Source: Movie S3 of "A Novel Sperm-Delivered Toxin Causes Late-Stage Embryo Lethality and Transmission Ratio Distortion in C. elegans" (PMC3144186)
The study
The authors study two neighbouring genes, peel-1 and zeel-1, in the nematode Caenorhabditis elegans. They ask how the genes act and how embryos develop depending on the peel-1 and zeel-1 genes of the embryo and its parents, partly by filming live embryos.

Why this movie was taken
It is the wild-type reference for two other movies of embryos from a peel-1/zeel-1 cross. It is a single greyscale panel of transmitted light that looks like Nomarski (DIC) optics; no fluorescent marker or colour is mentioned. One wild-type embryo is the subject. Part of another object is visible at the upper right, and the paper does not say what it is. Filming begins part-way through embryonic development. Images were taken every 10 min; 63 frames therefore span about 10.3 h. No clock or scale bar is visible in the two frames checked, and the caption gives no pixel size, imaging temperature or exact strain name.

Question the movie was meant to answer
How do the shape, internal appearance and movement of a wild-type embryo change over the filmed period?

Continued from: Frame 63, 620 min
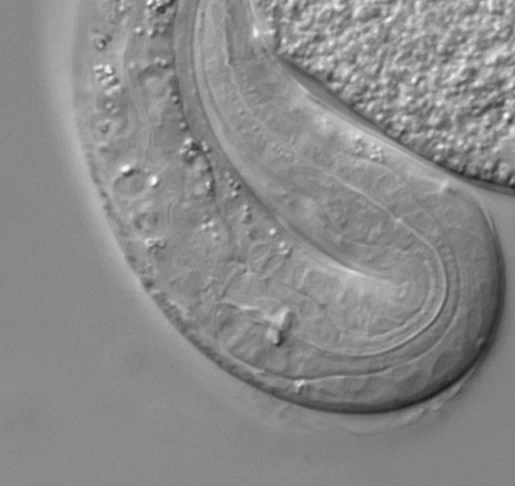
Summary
A *C. elegans* embryo builds a worm inside a fixed shell by dividing stored cytoplasm, then rearranging, squeezing and moving the resulting cells. From 0 to 80 min, cleavage replaced large, granule-ringed blastomeres with many smaller cells. By 120–160 min, granule-poor tissue, probably head, had separated from the yolk-rich middle, and a waist formed. The embryo bent into a comma by about 210 min and reached roughly two-fold by 260 min. In other work, epidermal actomyosin drives this early elongation (PMC11189629).

From 270 min its posture changed in every sampled frame, almost certainly through body-wall muscle, and it elongated past two-fold. Muscle tension transmitted to the epidermis probably drove this later lengthening, to about three-fold by 360–420 min. Probable pharynx became recognisable at 370–400 min, and a three-pointed mark, probably the terminal bulb's lumen, appeared at 450 min. Its thick arms at 550 min suggest a cuticle-lined grinder. The worm broke out between 590 and 600 min, probably posterior part first, and was uncoiling at 620 min.

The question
The movie answers the question clearly for shape and general appearance, but only partly for movement. Shape runs from a rounded cell mass (0 min) through comma (210 min), two-fold (260 min) and folded tube (300–420 min) to an emerging worm (600–620 min). Internally, granule-ringed blastomeres give way to granule-poor head tissue, a bulbed pharynx (400, 550 min) and gut with large nuclei (470, 620 min). From 270 min the worm mostly shifted around one coil in a constant winding sense, with a brief reversal at 470 min. By contrast, in companion Movie S1 one *peel-1*-affected embryo held nearly the same folded posture for its last five hours or more. But 10-min sampling hides twitching onset, speed and path, one focal plane prevents exact length measurement, and one embryo cannot define normal variation.

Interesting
1. The gut shows fewer granules late: about 40–50 in equal-sized patches at 300–430 min, but about 20 at 560–620 min. Intestinal cells may be consuming or dispersing yolk and lipid, although the focal plane and bending of the gut affect each count. Confidence is moderate for the decline, low for its cause. Z-stacks with a yolk-protein reporter and lipid label could test this.

2. The worm seems to have left the shell gut-bearing part first, with the probable head still tucked in the closed end at 610 min. Hatching may not require the head to lead; the breach may form wherever weakened shell meets pressure. Confidence is moderate, because the leading tip is out of view. Rapid wide-field filming of many hatchings, with a head marker, would show the leading end and rupture site.

3. The granular neighbour never shows a recognisable body during 620 min, and the number of granules in a fixed patch stays about the same to 450 min, though their texture becomes slightly coarser. It could be an arrested embryo or unfertilised oocyte, but only part is visible. Confidence is low. Filming it whole with membrane and histone markers would distinguish these.

